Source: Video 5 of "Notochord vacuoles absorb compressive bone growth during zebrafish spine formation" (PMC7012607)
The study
The authors use live imaging and genetics in zebrafish to ask how the large fluid-filled vacuoles of notochord cells form and what they do during spine formation. Each vacuolated cell normally holds one vacuole, a lysosome-related organelle filling most of the cell. The recessive mutant spzl carries a premature stop codon in the kinase gene dstyk.

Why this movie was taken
To examine membrane trafficking to the vacuole in the mutant, as the counterpart of similar wild-type movies. It shows a living homozygous spzl-/- embryo, from about 48 h post fertilization, by light sheet microscopy. Green is GFP-Rab32a, expressed in the notochord (nfatc:gal4; UAS:GFP-Rab32a), which labels vacuole membranes and vesicles. Single panel, no printed clock or scale bar. The related figure describes a 17 h recording (the text says 18 h); the frame interval, the head-tail direction and whether frames are single planes or projections are not stated.

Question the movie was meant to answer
How do GFP-Rab32a-labelled compartments in the mutant notochord behave over time, and do any of them merge?

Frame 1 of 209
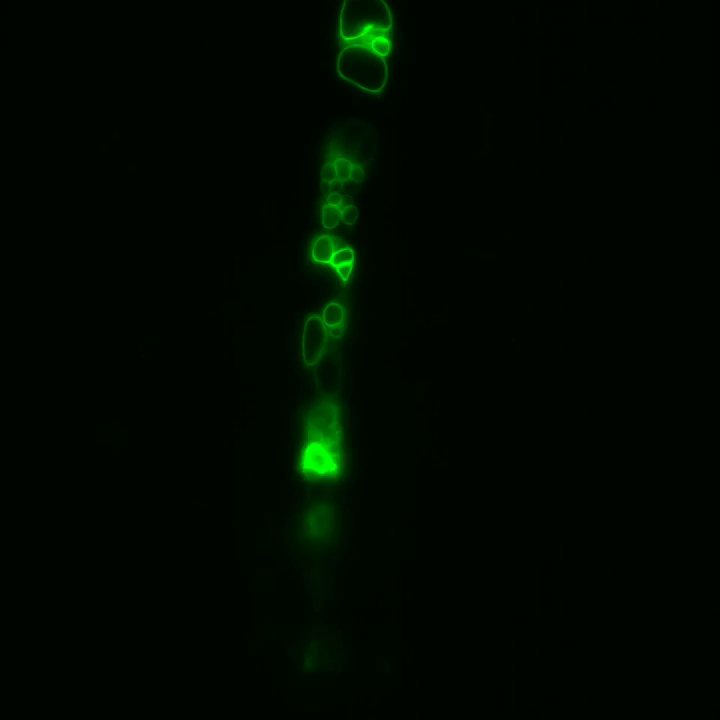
The notochord is a stiff rod along the embryo's axis, built from large vacuolated cells inside an epithelial sheath. Normally each inner cell inflates a single lysosome-related vacuole by delivering membrane and fluid to it, and the swollen cells press against the sheath, making the rod turgid. Rab32a is a small GTPase on the membranes of lysosome-related organelles, so GFP-Rab32a outlines vacuoles as rings around dark lumens and also marks the vesicles that may feed them. In this spzl-/- embryo, which carries a premature stop in the kinase gene dstyk, the movie asks whether such compartments can still merge into one vacuole.

At the start, the mutant notochord is already fragmented in places. Several stretches hold clusters of small, separate Rab32a-ringed compartments, some flattened against each other, so their membranes touch without obvious merging. Two much larger compartments near one end, with a small one wedged between them, suggest that some cells have built near-normal vacuoles. Near the other end, one cell is filled with intense, diffuse label around a small dark centre, probably cytosolic or densely packed vesicular Rab32a with little vacuole. Unlabelled gaps probably reflect patchy Gal4 expression or cells out of focus, and without a cell-border marker, which rings share a cell is uncertain.

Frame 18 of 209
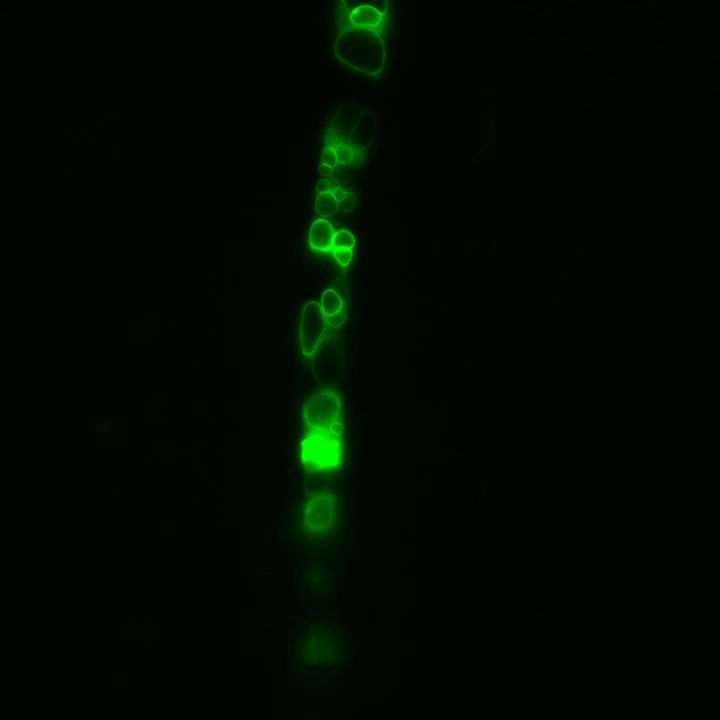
The mutant compartments are mostly reshaping and pressing against each other while staying separate. In the bright three-compartment cluster, the largest ring widens slightly and the two smaller ones round up, yet the Rab32a-labelled walls between them persist. That persistence means contact alone is not producing fusion here over about 1.5 h, if the frames evenly span the 17 h. The picture renews only every six frames, about every half hour, so a quick fusion or rebound would fall between images. In the next group along, a small compartment below the round one looks larger within two renewals, then partly slips beneath it, so its apparent growth may be a changing cross-section.

The clearest candidate for merging lies between the two large vacuoles. A second profile with a bright cap opens beside the small ring there; half an hour later one broader, lens-shaped compartment carries the cap and the small ring is gone. Fusion is possible, but the small ring may simply have left the focal plane as its neighbour moved in. Such movement is likely, since the whole rod shifts lengthwise and several blurred rings sharpen, including a vacuole beside the intensely labelled cell. That cell has lost its visible dark centre, perhaps for the same reason.

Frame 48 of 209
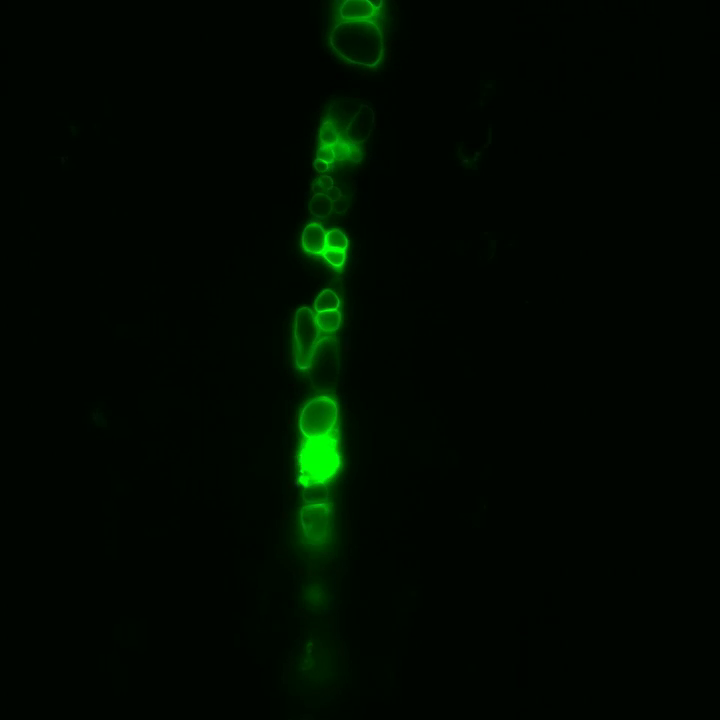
The mutant's Rab32a compartments are still packing against each other rather than merging, now over about another 2.4 h if frames evenly span 17 h. The three-compartment cluster keeps its internal walls. The small compartment that had slipped beneath its round neighbour comes back out and meets it end to end across a flat shared membrane, supporting the earlier reading that its apparent size change was a shifting cross-section. The elongated vacuole beside them becomes indented and tapers, probably because neighbouring compartments press on a wall that is not fully turgid.

The intensely labelled cell changes from boxy to rounded, and late in the interval a small bright protrusion appears at its far edge. This could be blebbing of a stressed cell or squeezing by its neighbours. The tiny ring between it and the adjacent vacuole gradually fades from view; fusion is possible, but so is being hidden by the rounding cell or leaving focus. The dimming group of small compartments has probably also drifted in depth, since its rings remain distinguishable.

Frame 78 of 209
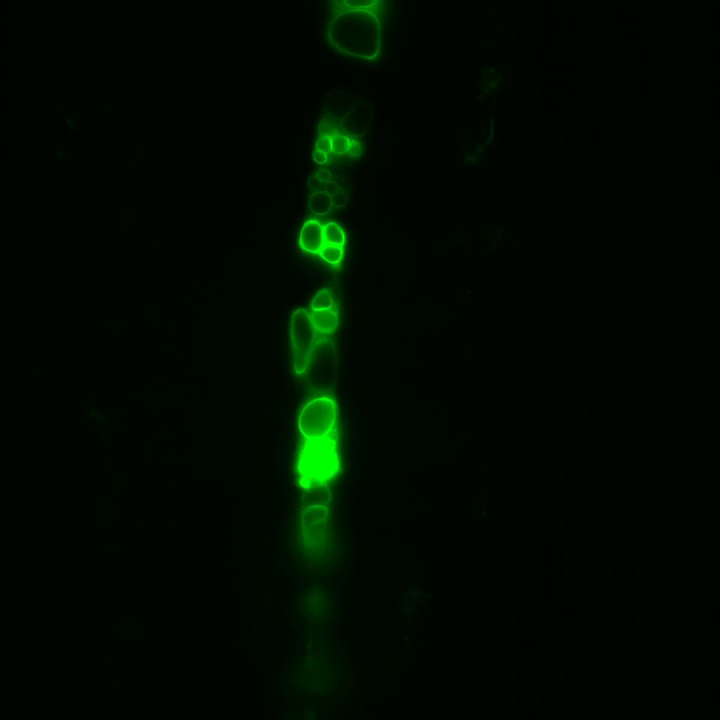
The mutant compartments still keep their boundaries, now for another roughly 2.4 h if frames evenly span the 17 h. In the three-compartment cluster the lowest member rounds up while every Rab32a-labelled wall persists. In the next pair the end compartment shrinks in profile and becomes more pointed, but its shared membrane stays sharp, so its loss of area is not evidence of merging. The elongated vacuole narrows, probably under continued squeezing.

Nearer the two large vacuoles, a blurred mass resolves into small adjoining rings while one neighbouring ring fades. Fusion is possible, but a shift in depth is likelier, especially as the dim group beside it sharpens again with its separate rings intact, supporting the earlier drift reading.

The intensely labelled cell keeps its protrusion, so this is a lasting deformation rather than a transient bleb. Beyond it, a curved membrane appears within a vacuole's outline, either an infolding or an overlapping compartment. Slight spreading of landmarks along the rod may reflect axis growth.

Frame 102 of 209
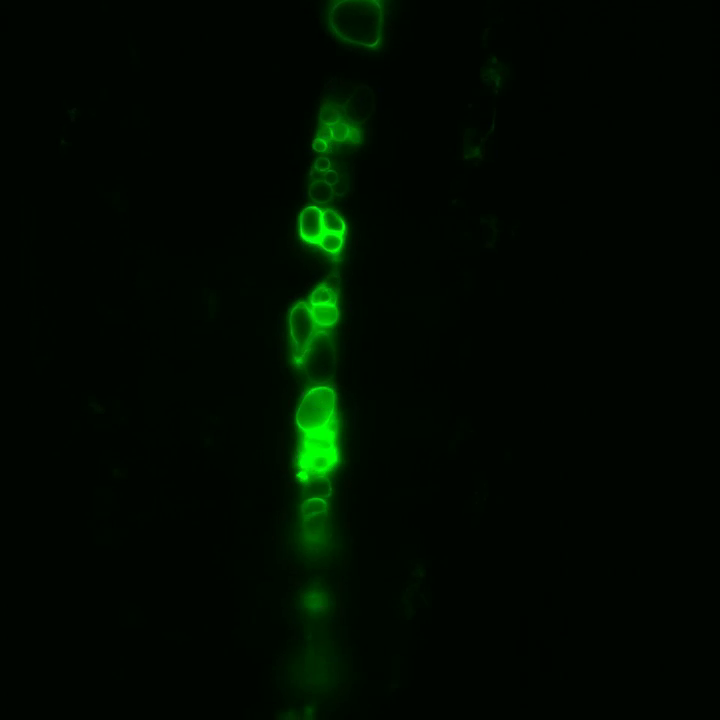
The mutant compartments still show no clear merging over roughly another 2 h, if frames evenly span the 17 h, and some membranes are becoming more folded or subdivided. The three-compartment cluster keeps all its walls. Beside it, the pointed end compartment shrinks further and a smaller ring appears within its outline late in the interval, either an infolding, an internal compartment or an overlapping neighbour; the flat membrane it shares with its partner persists. The elongated vacuole's taper draws down to a narrow, bright tip, probably where opposed membranes collapse together as its lumen is squeezed, though vesicles gathered there would look similar.

The intensely labelled cell changes late but quickly: its nearly uniform label gives way to a dark band and a small round lumen. It therefore probably holds several compartments crowded by Rab32a-rich material, previously masked by saturated signal. Whether these lumens are newly inflating or simply revealed by dimming or a depth shift is unclear, since a dark centre was also present at the start.

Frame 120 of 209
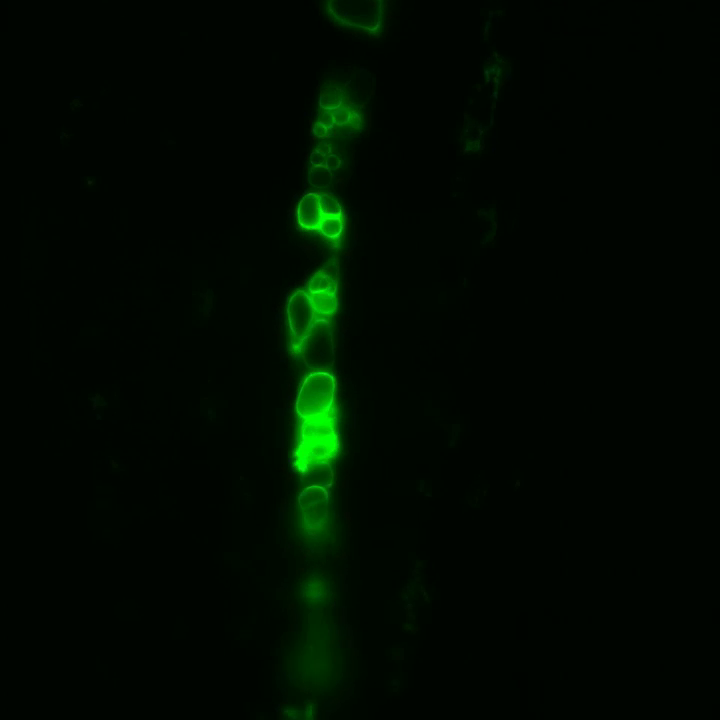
The mutant compartments again reshape without clear merging over about another 1.5 h, if frames evenly span the 17 h. The three-compartment cluster keeps its compartments, but the outer part of the wall between its largest member and the upper neighbour blurs and dims by about a third, as a tilting membrane would, while the rest of the wall stays sharp. The small ring inside the pointed end compartment persists, so it is a lasting internal or overlapping structure rather than a brief fold. In the dim group nearby a barely visible ring becomes distinct while another on the opposite side fades, which fits rotation through focus better than division. In the group at the end of the labelled stretch, a rounded compartment comes forward as a larger thin-walled one behind it dims.

The intensely labelled cell retains its dark band while its round lumen flattens, and its protrusion becomes larger and more lobed. The lumens are therefore deformable compartments that persist, probably squeezed as the cell's Rab32a-rich contents bulge outward, though this movie cannot distinguish crowding from cell damage.

Beyond it, the vacuole with the curved membrane comes into clearer outline. That inner membrane fades and then reappears as an oblique wall crossing the lumen, so its brief loss was not fusion and the space still looks subdivided.

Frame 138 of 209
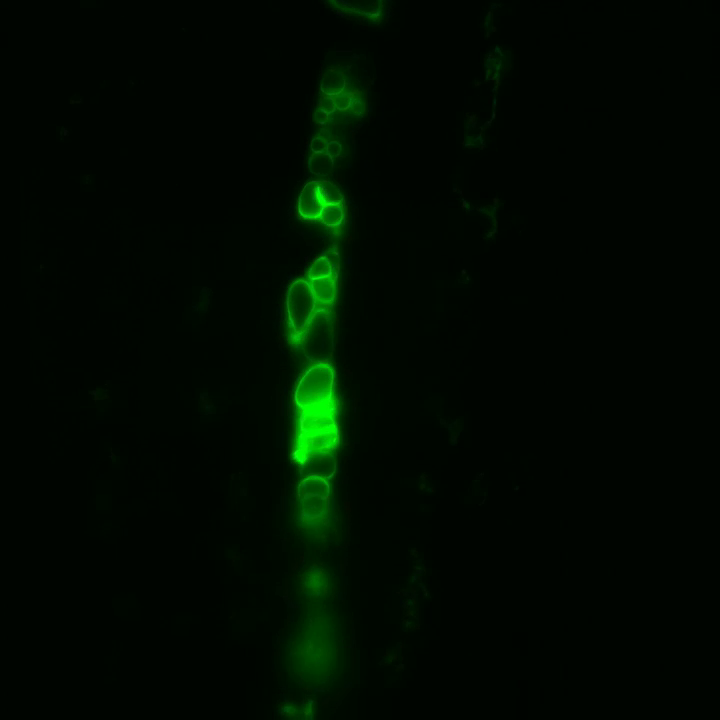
The mutant compartments keep rearranging for about another 1.5 h, if frames evenly span the 17 h, and the three-compartment cluster shows a wall changing form. Between one image and the next, about half an hour, the blurred wall between its largest member and the upper neighbour returns as a bright oblique stroke. The stroke runs unbroken down to the junction with the third compartment, so the earlier dimming was probably tilt rather than loss. Its other tip stops just short of the smooth outer membrane spanning both compartments; a small opening there is possible, but a buckled double membrane leaving focus at its tip fits equally well.

In the next pair, the small ring inside the pointed compartment gives way to one clearer lumen behind a sharp shared wall. The inner compartment may have expanded or merged with its surround, or moved through focus. In the dim group the recently distinct ring persists and sharpens while the ring above it blurs, again favouring movement in depth over division. In the group at the end of the labelled stretch, the rounded compartment keeps sharpening.

The intensely labelled cell's lumens are now flattened bands, and its protrusion is less lobed, consistent with continued squeezing. Beyond it, the oblique inner wall resolves into a rounded outline, favouring a separate, overlapping compartment over an infolding.

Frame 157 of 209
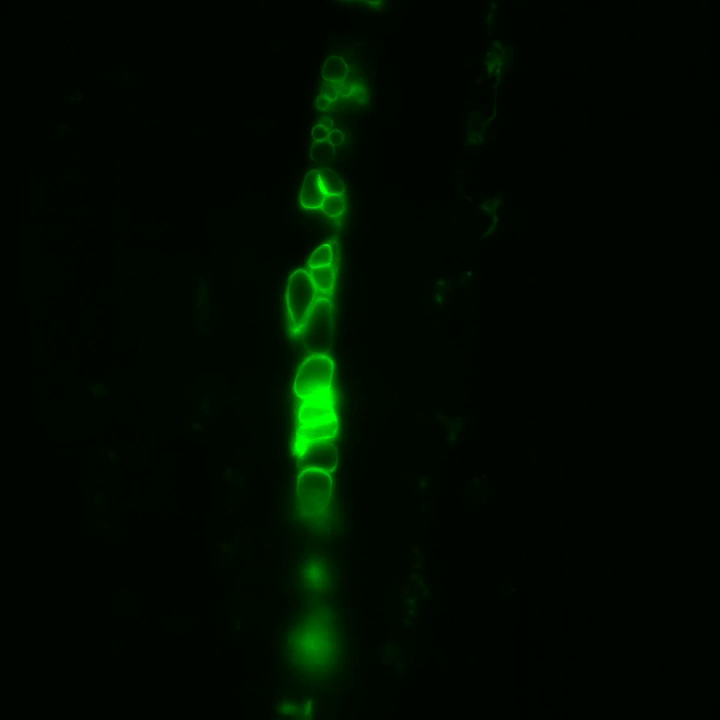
The mutant compartments mostly hold their arrangement over roughly 1.5 h, if frames evenly span the 17 h, but one boundary fades from view. In the vacuole beyond the intensely labelled cell, the inner rounded outline dissolves over about an hour, leaving one broad Rab32a-lined profile. Its near half has a dark lumen, but the far half, where the rounded compartment lay, turns hazy rather than dark. That pattern, and the earlier loss and return of this wall, make a compartment slipping out of focus likelier than fusion, though fusion remains possible.

The bright oblique wall in the three-compartment cluster persists and still separates most of the largest member from its upper neighbour; only its tip beside the outer membrane stays faint, so a small opening there is neither supported nor excluded. The next pair also keeps its sharp shared membrane. The blurred ring in the dim group becomes clear again, further favouring movement in depth over division. In the group at the end of the labelled stretch, the rounded compartment becomes angular, as if pressed by neighbours not yet in focus.

The intensely labelled cell keeps its flattened lumens, one broadening slightly, while the neighbouring vacuole on its protrusion side looks fuller, perhaps from fluid entry or a changed cross-section.

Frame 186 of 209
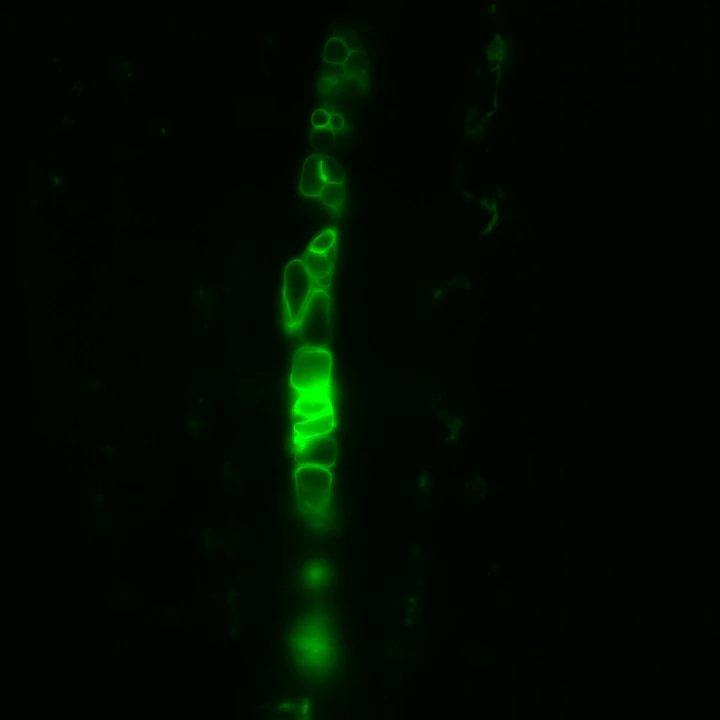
The mutant compartments become more subdivided in places over about another 2.4 h, if frames evenly span the 17 h. In the pair beside the elongated vacuole, the pointed compartment gradually narrows to a tilted oval while its partner rounds up. Late on, thin curved Rab32a membranes become clear beneath that partner, either small compartments crowding the gap or ones moving into focus. The three-compartment cluster keeps its walls, and the bright stroke extends closer to the outer membrane.

In the group at the end of the labelled stretch, several small rings give way to a larger, angular compartment sharing a flat wall with the main ring. Fusion or swelling is possible, but blurring there makes movement in depth equally plausible. The intensely labelled cell's lumens now lie clearly apart across an oblique wall, so squeezing has not merged them. A dimmer notch opens at its edge between them, which fits a fold or a border between two cells. The vacuole where an inner wall faded keeps one broad outline, but curved membranes appear in its hazy far half, so it may still be subdivided out of focus.

Landmarks toward that end shift progressively further than those at the other, consistent with axis lengthening, though tilting could contribute.

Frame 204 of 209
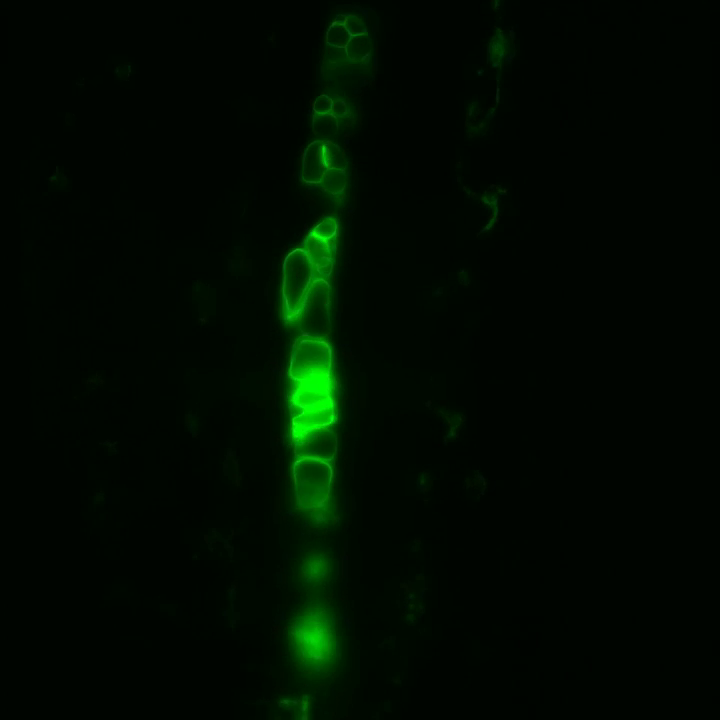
The mutant compartments end another roughly 1.5 h still divided, if frames evenly span the 17 h. The group at the end of the labelled stretch sharpens into at least three rings meeting at shared walls, including a small one not distinct before. The angular compartment noted earlier remains beside its neighbour, so movement in depth now better explains the rings lost there than wholesale fusion. In the three-compartment cluster the bright wall now reaches the outer membrane, so the two compartments look fully separated and a lasting opening at its tip is unlikely. In the adjacent pair, the tilted oval shortens while its partner lengthens and the crowded membranes beneath it persist, probably reflecting neighbours repacking.

The intensely labelled cell's lumens change outline but stay separate, and the notch between them persists. Beyond it, the broad vacuole still has a dark near half and a hazy far half holding curved membranes at first, so one merged lumen is not shown.

The notochord again shifts more toward that end, while labelled cells beside that end move only about an eighth as far and those farther along about a third to a half as far as the rod. Simple whole-embryo drift therefore fits poorly; lengthening or sliding relative to surrounding tissue is likelier.

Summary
Notochord cells normally inflate one lysosome-related vacuole each by delivering membrane and fluid to it, and their turgor against the sheath stiffens the rod. In this spzl-/- notochord, GFP-Rab32a instead outlines many small compartments in several stretches, alongside some large vacuoles (frame 1). Times assume frames evenly span 17 h; the movie holds 35 distinct images, about half an hour apart.

The compartments press together, round up and repack, but mostly keep their walls. The three-compartment cluster stays divided to about 17 h (frame 204). Next to it, two compartments share a flat membrane from about 2 h (frame 24), and more small profiles crowd around them by the end. The intensely labelled cell looks uniformly filled at 4 h, shows lumens from about 8 h, and ends with flattened, separate lumens. Beyond it, an inner outline in one vacuole fades between about 11.5 and 12.5 h. The rod shifts lengthwise for about 2 h, nearly stalls to about 7 h while its ends spread apart, then shifts again, always most at the end where the large vacuoles began. Its in-focus landmarks end nearly a fifth farther apart.

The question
The movie answers this partly. Rab32a compartments in the mutant mostly deform, press together and stay separate; frames 1, 48, 120, 157 and 204 show the three-compartment cluster still divided. Contact over many hours is therefore not enough for merging here. This agrees with another dstyk mutant, in which most small vesicles failed to fuse at 20-30 hpf (PMC6981171).

No fusion is proven. Between the two large vacuoles, two profiles become one by frame 12, during a depth shift. The vacuole beyond the intensely labelled cell looks divided at frame 138 and broader by 150, but its far half stays hazy and later shows curved membranes, so a compartment leaving focus is likelier. In the study's wild-type Video 4, a ring beside a main vacuole stays separate for about 11 image steps, then its wall vanishes within one step, leaving a lobe on the vacuole. Slow merging is thus also normal, and without matched intervals this movie cannot show how much slower the mutant is. Rare fusion cannot be excluded, and without cell borders some neighbouring rings may belong to different cells.

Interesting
1. One wall in the three-compartment cluster blurs, then returns as a bright stroke from frame 132 and persists to 204. Its tip first stops short of the outer membrane but reaches it by the end, so a lasting opening is unlikely. It stands out partly because the rest of the cluster dims. It could be a buckled double membrane or a docking site gathering Rab32a without fusing. Confidence is low; volumetric imaging with a cell-membrane marker and electron microscopy would separate these.

2. The intensely labelled cell ends with flattened lumens, yet occupies about a third more of the rod's length at frame 204 than at 48. Simple lengthwise squeezing therefore fits poorly; underinflated vacuoles in a stretching or damaged cell are possible. A notch opening between its lumens late on suggests it might be two cells. The shapes are clear, the cause uncertain. A death reporter, cytosolic and membrane markers and laser puncture of neighbouring vacuoles would test this.

3. The notochord slides past labelled cells alongside and stretches more than they separate: about 12% against 2% from frame 96 on. The rod may lengthen relative to surrounding tissue despite fragmented vacuoles. The wild-type movies also show the rod stretching, so this is not mutant-specific, and other dstyk mutants still end up shorter than wild type (PMC6981171). Confidence is moderate, since tilting could contribute. Tracking notochord, sheath and somite landmarks in three dimensions, in mutants and siblings, would test it.

